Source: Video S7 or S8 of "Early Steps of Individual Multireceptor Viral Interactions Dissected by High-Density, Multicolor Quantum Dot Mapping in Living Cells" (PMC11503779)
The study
The authors label three membrane proteins with quantum dots on living immature dendritic cells, derived from blood monocytes of healthy human donors, add GFP-labelled virus-like particles (VLPs), and map where single molecules are found over time.

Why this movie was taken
It follows one small membrane region around a single VLP (HIV-1 if this is S7; type not stated for S8). These are plotted positions, not raw images: DC-SIGN (yellow), CD44 (magenta), Gal-9 (added recombinant protein, cyan) and VLP (green). Lines joining points of a protein are probably drawn by the clustering algorithm. Each frame accumulates localizations over a 2 s window, printed at the top; windows overlap. TIRF imaging at 30 Hz for 90 s, at 37 °C, on the basal membrane. Scale bar 1 µm.

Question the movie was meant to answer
How do the positions and explored areas of the three proteins and the VLP change over time, and how does the VLP behave at the membrane?

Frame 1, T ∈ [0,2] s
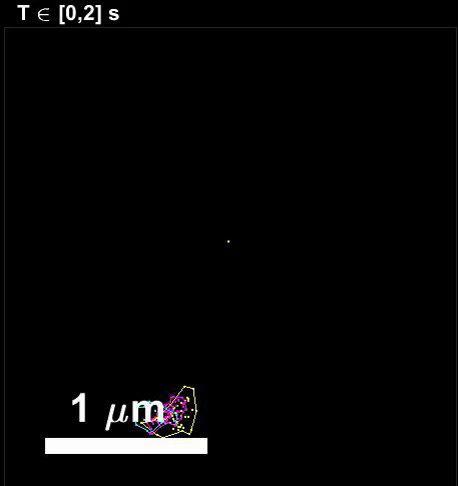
On its basal membrane, an immature dendritic cell displays DC-SIGN, a tetrameric lectin that captures viruses by their mannose-rich glycans. CD44 spans the same membrane; in other cells it binds hyaluronan outside and can couple to cortical actin through ERM proteins, which slows its diffusion. Gal-9, added here as recombinant protein, has two sugar-binding domains and can bridge glycoproteins into a loose lattice. The experiment asks whether these three share nanoscale territory, and whether a virus-like particle meets or reorganizes that shared platform as it explores the membrane.

In this first window the three proteins already occupy one common patch, roughly 0.4 µm across. CD44 localizations pack its core, DC-SIGN covers the widest area and extends beyond CD44 on one side, and Gal-9 overlaps the opposite side, though the scale label hides part of it. Such overlap within 2 s suggests confinement, probably by Gal-9 bridging, actin corrals or both, but repeated localizations of a few molecules would look similar, so the points do not count receptors. A lone DC-SIGN localization lies about 1.1 µm away. No VLP localization is discernible yet, so this patch does not visibly depend on a particle being there.

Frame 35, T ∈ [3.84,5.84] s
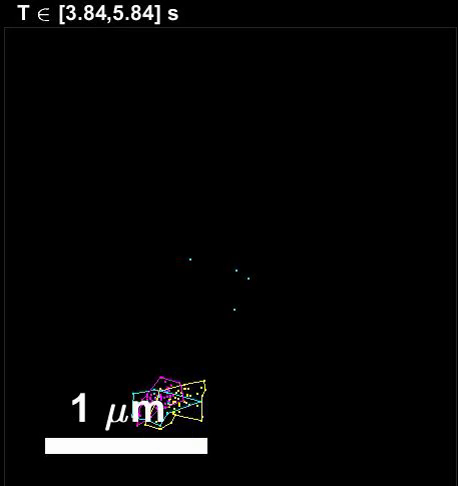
The patch persists, with the three proteins staying within it for almost 6 s, while Gal-9 explores it more widely. Gal-9's outline, first concentrated on one side, now stretches through the CD44-rich core to DC-SIGN's far flank. Only a few localizations set that reach, so one mobile Gal-9, or one that binds there, could explain it without a growing lattice. CD44 also spreads beyond its earlier compact core, as expected if its tethering is loose or transient, while DC-SIGN stays densest on its own side. The overlap is therefore partial and fluid, not a rigid three-protein complex.

The lone DC-SIGN localization has dropped out, and four scattered Gal-9 localizations now lie 0.7–0.9 µm from the patch. These are probably brief encounters: Gal-9 diffusing through, or binding glycans and releasing them, although quantum-dot blinking would also make them sparse. No VLP localization is discernible, so these rearrangements cannot be tied to virus contact.

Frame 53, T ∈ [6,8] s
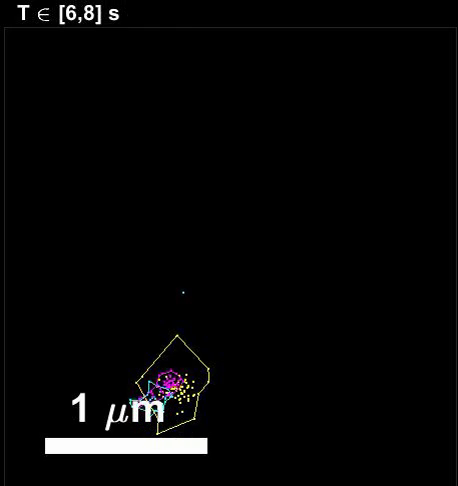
DC-SIGN widens its explored area while CD44 and Gal-9 draw back toward their own sides of the patch. DC-SIGN's outline has lengthened from about 0.45 to 0.6 µm, but a few peripheral localizations set that reach, while most remain beside the CD44 core. One mobile DC-SIGN, or another entering from outside, would explain this better than dispersal of the whole cluster. CD44 is again dense in a spot about 0.15 µm across, consistent with tighter transient confinement. Gal-9 no longer reaches DC-SIGN's far flank, which supports a brief excursion rather than a growing lattice.

Around 6 s a single VLP localization appeared about 0.6 µm from CD44's core, beside a slightly earlier Gal-9 localization, and was not followed by another. This suggests a particle passing close to the membrane, though a lone false detection could also explain it. DC-SIGN's widest reach came within about a second afterward, but one such sequence cannot show that the particle caused it.

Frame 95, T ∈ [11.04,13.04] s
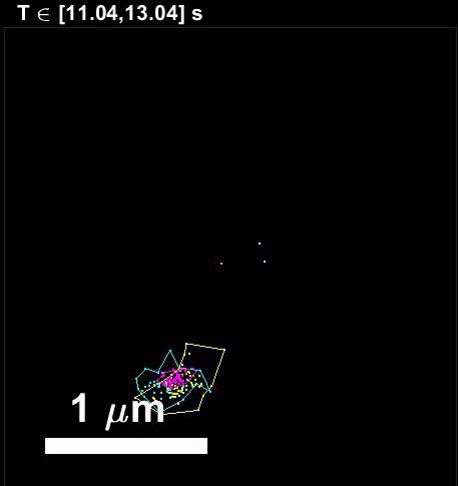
Gal-9 now ranges across most of the patch and stays there, so it shares ground with CD44 and part of DC-SIGN's territory for about 5 s. My earlier reading of its spread as only a brief excursion looks too narrow: the retreat was itself temporary. Repeated binding and release of glycans on patch proteins, probably CD44 among them, could hold Gal-9 here while letting it move. CD44 stretched toward DC-SIGN's side, then became dense again in the core, as expected for transient confinement. DC-SIGN's farthest reach vanished on one flank and reappeared on another, while most localizations stayed beside CD44, which supports a few mobile molecules.

About 0.6–0.9 µm away, three Gal-9 localizations occurred between roughly 8.4 and 9 s, possibly one moving molecule. DC-SIGN appeared about 0.05 µm from one of those positions within roughly a second. Both proteins have since been detected in this outlying region again, but too sparsely to show a second platform. No VLP is discernible, so the patch's persistence again does not visibly depend on one.

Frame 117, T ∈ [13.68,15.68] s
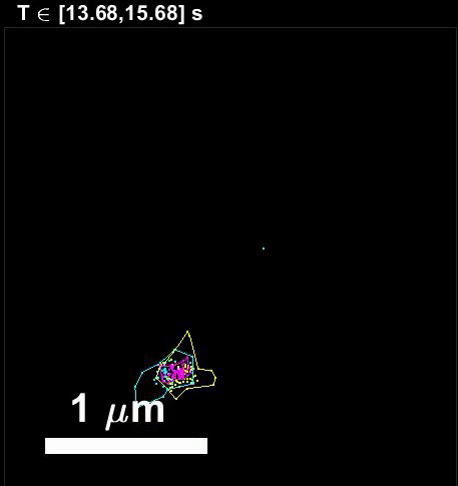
DC-SIGN and Gal-9 explore less ground around CD44, so their outlines overlap it more closely, but neither lectin has changed sides. DC-SIGN first lost most of its broad outer reach, shrinking from about 0.6 to 0.4 µm. With windows extending past about 15 s, Gal-9 appears more often within the core. The bulk of each lectin still lies about 0.07–0.08 µm from CD44's centre, on opposite flanks, as in the preceding seconds. The closer overlap therefore reflects fewer outward excursions rather than the two lectins converging. Stronger confinement within one corral would do this, with Gal-9 exchanging among glycans inside it; fewer mobile labelled molecules would look the same. In other dendritic cells Gal-9 binds CD44 and organizes it at the surface (PMC12456409), so CD44 is a plausible anchor, though binding is not visible here.

In the outlying region, Gal-9 and DC-SIGN appeared about 0.09 µm apart around 13.3 s, then dropped out. A probable Gal-9 has since appeared within 0.05 µm of where DC-SIGN was last detected around 12 s. This hints at recurrent visits, not a stable platform. No VLP is discernible, so the tightening does not visibly require one.

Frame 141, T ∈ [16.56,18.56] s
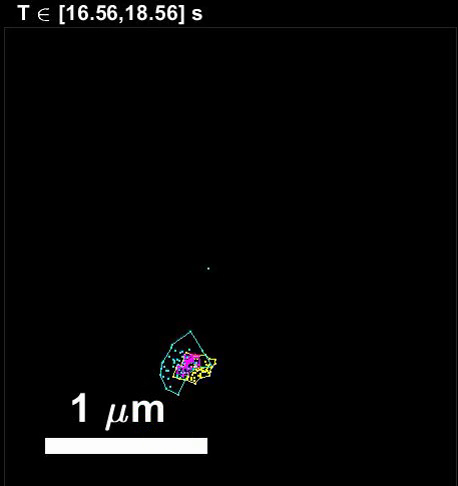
DC-SIGN and Gal-9 keep their opposite flanks of CD44 while the outer limits of what they explore change within seconds. Their outlines nearly coincided once the windows reached about 17 s, but a few peripheral localizations set those edges; the bulk of the two lectins stayed roughly 0.12 µm apart. DC-SIGN has since contracted to about 0.29 µm across on its usual side, leaving Gal-9 scattered more widely on the other. This looks like brief excursions from a stable arrangement, not the platform mixing and then sorting out again. Reversible glycan binding inside a corral would allow such excursions. A constant offset between the label channels would also preserve the order.

CD44's dense core moved about 0.09 µm toward DC-SIGN's side, and the other two proteins shifted roughly the same way. In the companion movie of the same region, another CD44 patch more than 1 µm away has moved in a similar direction so far, so either the cortex or the image is shifting over a wide area.

A Gal-9 reached a site outside the core, within about 0.02 µm of where DC-SIGN had been a second or two earlier. Farther out, successive Gal-9 localizations appeared 0.9, then about 0.6 µm from the patch, possibly one diffusing molecule. No VLP is discernible.

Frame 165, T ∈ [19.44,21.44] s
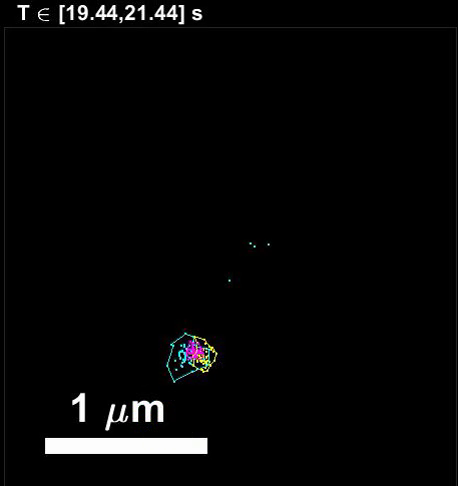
The platform keeps its shape: DC-SIGN and Gal-9 stay mostly on opposite flanks of CD44 while their excursions shorten. Gal-9 lost its widest reach first, once the windows began after about 17.5 s. DC-SIGN then probed outward on two flanks between roughly 18.5 and 20 s before drawing back to about 0.2 µm across. CD44 remains a dense core, and Gal-9 gathers beside it while still reaching into DC-SIGN's ground. This suggests that a central zone, probably held by actin corrals and glycan binding, retains molecules that only briefly wander out. CD44's core and DC-SIGN moved another 0.08–0.1 µm together, with Gal-9's dense points following less clearly, so corral movement and image drift both remain possible.

Farther out, two probable Gal-9 localizations appeared about 0.8 µm away near 20.5–21 s. Two more followed within a second, one only 0.5 µm away, perhaps a single mobile molecule. No VLP is discernible, so the tightening does not visibly depend on one.

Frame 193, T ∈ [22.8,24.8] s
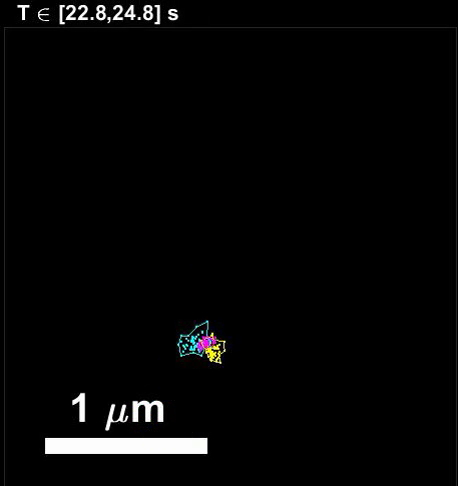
Gal-9 and DC-SIGN become more confined on their own flanks of CD44, so their zones overlap less and CD44 is the ground that both still touch. The distance between the two lectins' centres has not grown, staying at about 0.13–0.14 µm; what changed is their spread. From the windows starting after about 21 s, Gal-9 stopped reaching into most of DC-SIGN's territory and now spans about 0.25 µm, while DC-SIGN packs into about 0.2 µm on the other flank. If labelled Gal-9 mainly engages CD44 or its glycosylated neighbours here, the two lectins could share a platform without binding each other directly. Separate subcompartments in one actin corral, or a fixed offset between label channels, would look the same. A single Gal-9 localization reached outward between about 22.4 and 22.8 s without widening the cluster lastingly.

All three proteins shifted the same way again, by roughly 0.09 µm. Gal-9 now follows more clearly, favouring movement of the whole corral or image drift.

Farther out, the Gal-9 localizations around 0.8 µm preceded the one at 0.5 µm, consistent with one molecule approaching, but none traces its arrival. No VLP is discernible.

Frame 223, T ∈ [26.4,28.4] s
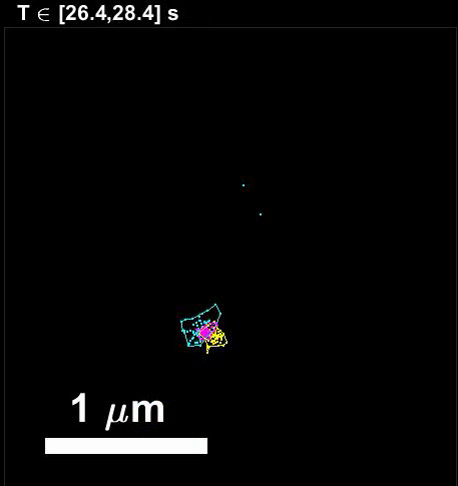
The platform holds its arrangement: CD44 stays dense between Gal-9 on one flank and DC-SIGN on the other. DC-SIGN reached slightly further beneath CD44, toward Gal-9's flank, around 26–27 s, but stayed mostly compact. After about 27.2 s Gal-9 extended outward along CD44's edge to span roughly 0.3 µm; a few localizations set that reach, so one loosely held Gal-9 could explain it. The unchanged spacing of the three centres, with only their edges moving, fits leaky subcompartments of one corral, though a constant offset between the label channels would give the same spacing. All three proteins moved about 0.07 µm together, still consistent with whole-corral movement or image drift.

Farther out, four probable Gal-9 localizations appeared in succession between about 25.3 and 27.7 s, stepping from roughly 0.7 to 0.95 µm away. This suggests one molecule diffusing outward, though separate arrivals are possible. The last lay about 0.05 µm from where DC-SIGN was detected a second earlier, adding another near-coincidence without a stable second platform. None of these points has the larger symbol drawn for the VLP, so no particle was localized near the platform here.

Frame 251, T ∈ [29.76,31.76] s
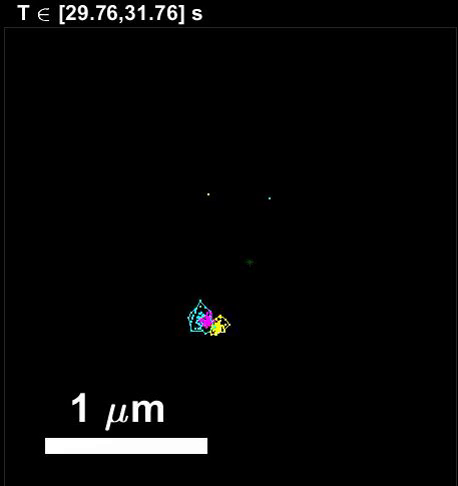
A VLP probably passes near the platform without stopping while the three proteins tighten. One VLP localization appeared at about 30.2 s, some 0.45 µm from CD44's core. The companion movie of the same region shows another within a quarter of a second, 0.37 µm from it. One particle moving quickly over the surface would fit, as would two particles or a false detection. Neither is followed by another at its site, so no binding is seen.

DC-SIGN has drawn in to about 0.14 µm across and now little more than abuts CD44, while Gal-9 overlaps CD44's edge. The centres of the three proteins remain as far apart as before, so the loss of overlap comes from shrinking explored areas, not from DC-SIGN leaving. The localizations that gave the wider overlap predate about 29.8 s, so tightening began before the VLP was detected and the particle probably did not start it. All three proteins moved another 0.06 µm together, as in corral movement or drift.

Three Gal-9 localizations joined an earlier one within half a second, the nearest 0.2 µm from where the VLP appeared about a second later; a probable DC-SIGN followed elsewhere. These visitors crossed the VLP's neighbourhood, but none marks it as bound.

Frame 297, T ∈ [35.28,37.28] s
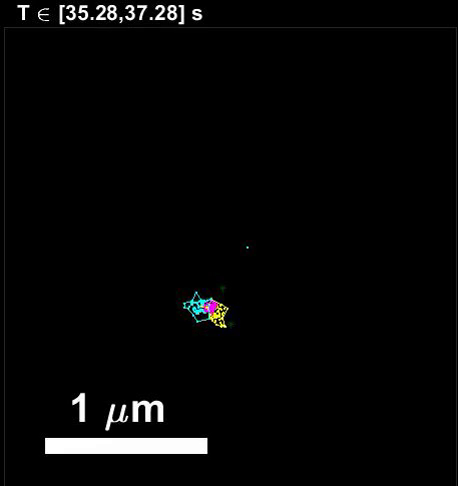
A probable VLP reaches the edge of the platform, on the side of CD44 away from Gal-9. Two VLP localizations appeared within about a quarter of a second of each other, near 36.4 s, one roughly 0.13 µm from CD44's core and the other almost touching DC-SIGN's outer edge. They lie 0.23 µm apart, so one particle may be skimming the border with some position error, or there are two. DC-SIGN capturing viral glycans could draw it there, but neither localization shows arrest.

The proteins' edges kept shifting before this. By windows ending near 32.7 s, DC-SIGN overlapped CD44 again as CD44 loosened; DC-SIGN then widened to nearly 0.2 µm and compacted before the VLP appeared. The three centres kept their spacing, so the platform breathes around a stable arrangement. Gal-9 localizations stepped from about 0.6 to 0.4 µm away around 33–34 s, briefly stretching Gal-9's outline, probably one inbound molecule. Another came around 36 s, 0.09 µm from the VLP's earlier site. All three proteins shifted another 0.09 µm together.

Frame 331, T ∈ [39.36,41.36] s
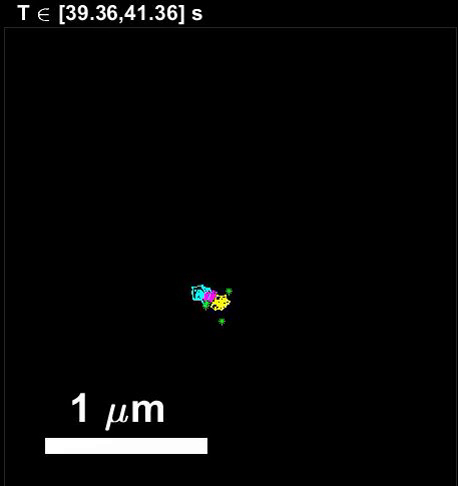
The VLP now lingers at the platform instead of only skimming past. A mark appeared around 38–38.6 s beneath Gal-9's flank, another beside DC-SIGN by about 40 s, then one on DC-SIGN's opposite edge and one about 0.07 µm from CD44's core. One particle hopping 0.15–0.2 µm between sites, held weakly by several contacts, would fit, but several particles would too. HIV-1 particles are typically 0.1–0.15 µm wide, so a VLP at these positions could touch the receptors. My earlier focus on DC-SIGN's side looks too narrow.

The proteins compacted meanwhile. Gal-9 lost its outward reach and now spans about 0.12 µm, DC-SIGN tightened before spreading slightly again, and CD44 stays dense between them. Particle contact could promote this by crosslinking glycans, but similar tightening occurred without a discernible VLP. The lectins remain sorted, so the particle has not visibly merged them. All three proteins moved another 0.07 µm together, as in corral movement or drift.

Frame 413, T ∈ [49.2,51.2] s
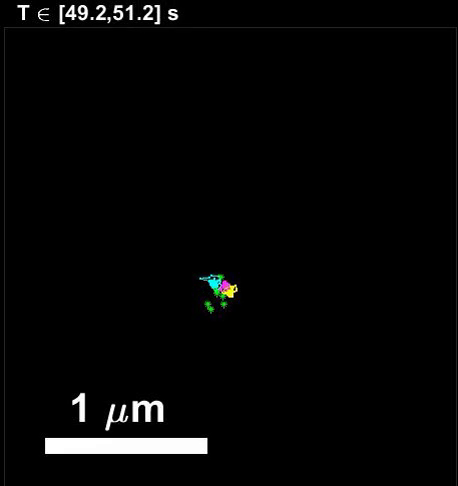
The VLP now appears to be held at the platform, moving within a small zone rather than visiting. Its marks grew from a few to about ten in the window starting at 44.4 s, almost ringing the three proteins, and all six now lie within 0.17 µm of CD44's core. Several weak glycan contacts, DC-SIGN's probably among them, could retain one particle while letting it shift. Almost no VLP was detected around 42.5–44.5 s, yet marks returned to the same place, so it either rebound there or stayed undetected. My picture of hopping between sites was too specific: position error on dim GFP could scatter a nearly fixed particle.

DC-SIGN stretched briefly during that gap, then compacted, and it now presses into CD44. Gal-9 remains on the other flank, with a thin outward reach of about 0.09 µm. Seconds of VLP presence have therefore not visibly merged the lectins. The proteins shifted about 0.1 µm together with the VLP's zone, consistent with attachment, but drift would carry everything equally.

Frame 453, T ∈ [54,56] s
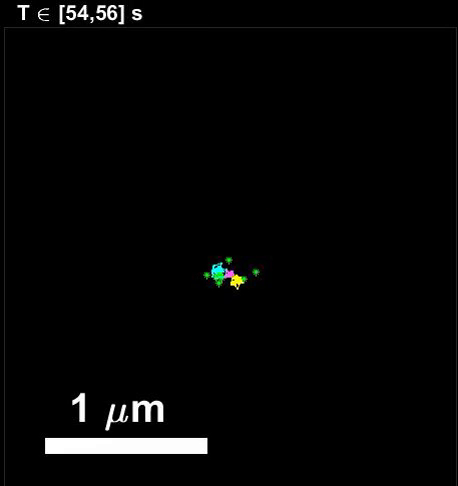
The VLP stays associated with the platform as both move over the coverslip. VLP localizations thinned until only one was clearly detected in the window starting at 52.56 s. They returned after about 54.6 s, and at least six now lie within 0.17 µm of CD44's core, several on or beside Gal-9 and others beside DC-SIGN. The marks span about 0.3 µm, so one weakly held particle may be shifting between contacts, although dim-GFP position error or a second VLP could also explain this. With so few marks, a change of contact side cannot be told from error. This second recovery after sparse detection supports retention or repeated rebinding.

Gal-9 lost its thin outward reach by about 50.6 s and now forms a rounder zone, CD44 stays compact, and DC-SIGN merely abuts it, so VLP presence near both lectins has not rearranged them. A lone Gal-9 appeared about 0.6 µm away near 53.6–54 s without visibly joining. The proteins moved another 0.08 µm together. In the companion movie of the same region, a compact DC-SIGN spot about 0.8 µm away stayed nearly still over these seconds. Simple image drift would have carried it along, so the platform itself is probably moving, perhaps on flowing cortical actin.

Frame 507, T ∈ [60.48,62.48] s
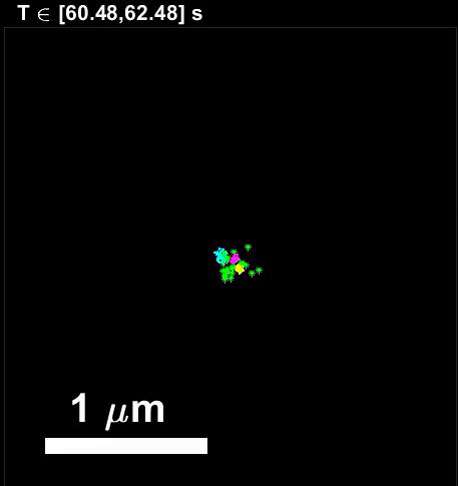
The VLP stays at the platform, its localizations scattering more widely and then drawing in, while its average position hardly changes. VLP localizations rose from about seven to some twenty in windows ending near 60 s, with outliers up to 0.3 µm from CD44's core. From about 60.5 s all lie within 0.17 µm again, and many crowd a spot about 0.08 µm across beside CD44, between the flanks held by Gal-9 and DC-SIGN. Their centre stays about 0.1 µm from Gal-9's, within 0.03 µm of where it was during the wider scatter. A particle held in one place throughout, localized with varying precision, fits this at least as well as one that roamed and then settled. Several glycan contacts, probably including DC-SIGN, could hold it. The rise in detections may mean the particle sits closer to the membrane in the TIRF field; a second VLP could explain the remaining scatter.

CD44 and DC-SIGN stay within about 0.06–0.08 µm each, and Gal-9 remains apart, so VLP retention still has not merged the lectins. The proteins shifted by another 0.1 µm and the VLP moved with them, while the DC-SIGN spot elsewhere in the region stayed nearly still. That makes attachment to a moving platform more likely than drift.

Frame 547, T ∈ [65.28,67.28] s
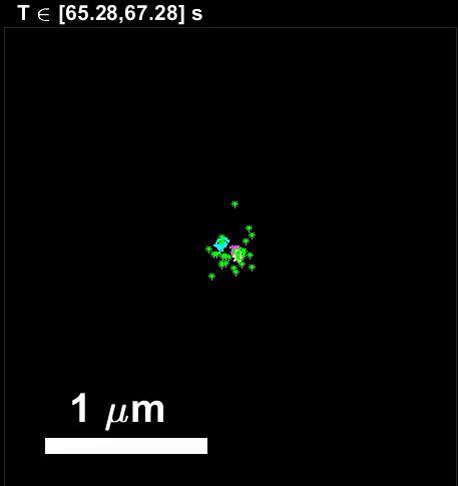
The VLP stays held at the platform, while its localizations spread out again around a nearly unchanged centre. The crowded spot beside CD44 had largely thinned out by the window starting at 62.16 s. Isolated marks reach nearly 0.3 µm from CD44's core, but most stay within about 0.17 µm, and the average position moved by only a few hundredths of a micrometre relative to Gal-9. A particle held by several weak contacts, some breaking while others persist, could jitter like this, but position error on dim GFP would give the same cloud. From windows ending near 66.5 s, more marks fall over DC-SIGN, consistent with its capturing viral glycans; that shift is too small to separate from scatter, and a second VLP also remains possible.

DC-SIGN and CD44 still adjoin, their centres about 0.06 µm apart as before, and Gal-9 remains apart after a small, brief reach toward CD44 around 63.6–65.6 s. The particle has therefore not visibly drawn the receptors together. Platform and VLP moved about 0.07 µm together, while the DC-SIGN spot elsewhere in the companion movie moved much less.

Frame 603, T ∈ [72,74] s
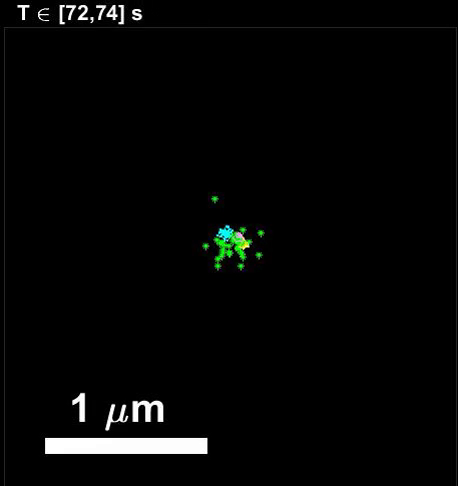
The VLP stays tethered to the platform and is now detected in most camera frames. VLP detections peaked at roughly forty in windows ending near 68.5–69.5 s, thinned to about fifteen by windows ending near 72 s, then partly recovered. At 30 Hz a 2 s window holds 60 frames, so a single particle can account for all of them. Most now lie within about 0.2 µm of CD44, along the side of the protein row between Gal-9 and DC-SIGN, with one outlier near 0.27 µm. The densest zone passed from DC-SIGN to beside CD44 and below Gal-9, yet the centre of all marks stayed within about 0.05 µm of its earlier place relative to Gal-9. One particle held by exchanging glycan contacts fits this, but so does a nearly fixed particle localized imprecisely. DC-SIGN capture is therefore neither shown nor excluded.

CD44 and DC-SIGN alternately overlapped and merely abutted at their edges, while Gal-9 stayed a separate compact zone centred about 0.08 µm from CD44. That contact does not track VLP crowding in any simple way. Platform and VLP moved on together by 0.07–0.08 µm, while the DC-SIGN spot elsewhere in the region showed no such net movement.

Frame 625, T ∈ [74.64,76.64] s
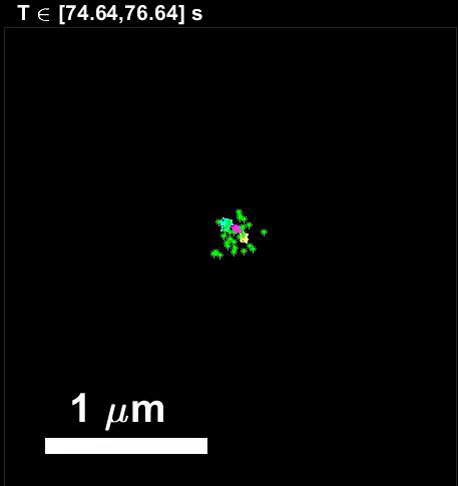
The VLP stays tethered, with its localizations surrounding the platform more evenly but centred where they were before. Its farthest outlier was last detected around 72.7–73.2 s, and every mark now lies within about 0.2 µm of CD44. VLP marks first crowded CD44 and DC-SIGN, in windows ending near 75–75.7 s, then thinned there while some appeared on Gal-9 and beyond CD44 on the other side. Their centre shifted by less than 0.04 µm relative to Gal-9, which is small beside their scatter of about 0.1 µm. One particle exchanging weak contacts around CD44 fits this, and Gal-9 could contribute by binding viral glycans, but position error on dim GFP would scatter marks over all three proteins in the same way.

DC-SIGN touched CD44 during the crowding and has since compacted to about 0.06 µm beside it, whereas Gal-9 remains separate on the other flank. Earlier windows showed no consistent link between such contact and VLP crowding. All three proteins and the VLP moved about 0.05 µm together, continuing the platform's motion past the stationary DC-SIGN spot elsewhere in the region.

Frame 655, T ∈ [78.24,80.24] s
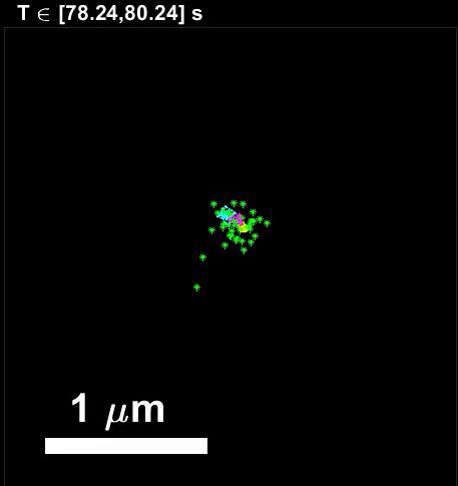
Most VLP localizations stay with the platform, but two outside it suggest that this tether is leaky or that a second particle is nearby. A mark appeared about 0.3 µm from CD44 around 79 s, then another about 0.5 µm away by 79.5 s, as if a VLP were stepping outward. New marks nevertheless appeared at the platform during and after this sequence, including two along Gal-9's outer side after 79.5 s. A single particle would therefore have had to release and return within about a second; a separate VLP or a false detection is at least as plausible. The centre of the main group has not moved relative to Gal-9.

CD44 loosened to about 0.1 µm, and Gal-9 elongated until its edge met CD44, in windows ending after about 79 s. This may reflect renewed glycan contact or weaker confinement. DC-SIGN still adjoins CD44's opposite end, so the lectins keep their order despite surrounding VLP contacts. All three proteins shifted roughly 0.06 µm together with the VLP. The stationary DC-SIGN spot reappears at its old place in the companion movie, which again argues against drift.

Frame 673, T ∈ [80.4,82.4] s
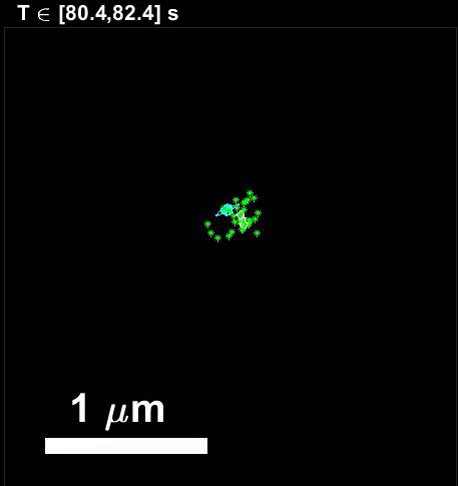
The VLP remains with the platform, and nothing follows up the apparent outward escape. The two outlying marks expired in turn without a step farther out or a return path, so a brief second particle or false detections now seem likelier than the tethered VLP leaving. All current VLP marks lie within about 0.2 µm of CD44. Several overlie Gal-9 and the CD44–DC-SIGN zone, while others have newly appeared beyond CD44 on the side away from the earlier outliers. One particle exchanging weak glycan contacts still fits, with dim-GFP position error adding scatter.

CD44 and DC-SIGN look blended in windows ending near 82 s, but VLP marks overlie them and their drawn colours wash out there. In the companion movie of the same region they can still be told apart, CD44 toward Gal-9 and DC-SIGN beyond it, about 0.05 µm apart. Merging of these two receptors is therefore not shown. Gal-9 keeps a dense core on its own flank, with thin reaches spanning about 0.16 µm, one edging toward CD44. Gal-9 and DC-SIGN thus keep their separate sides.

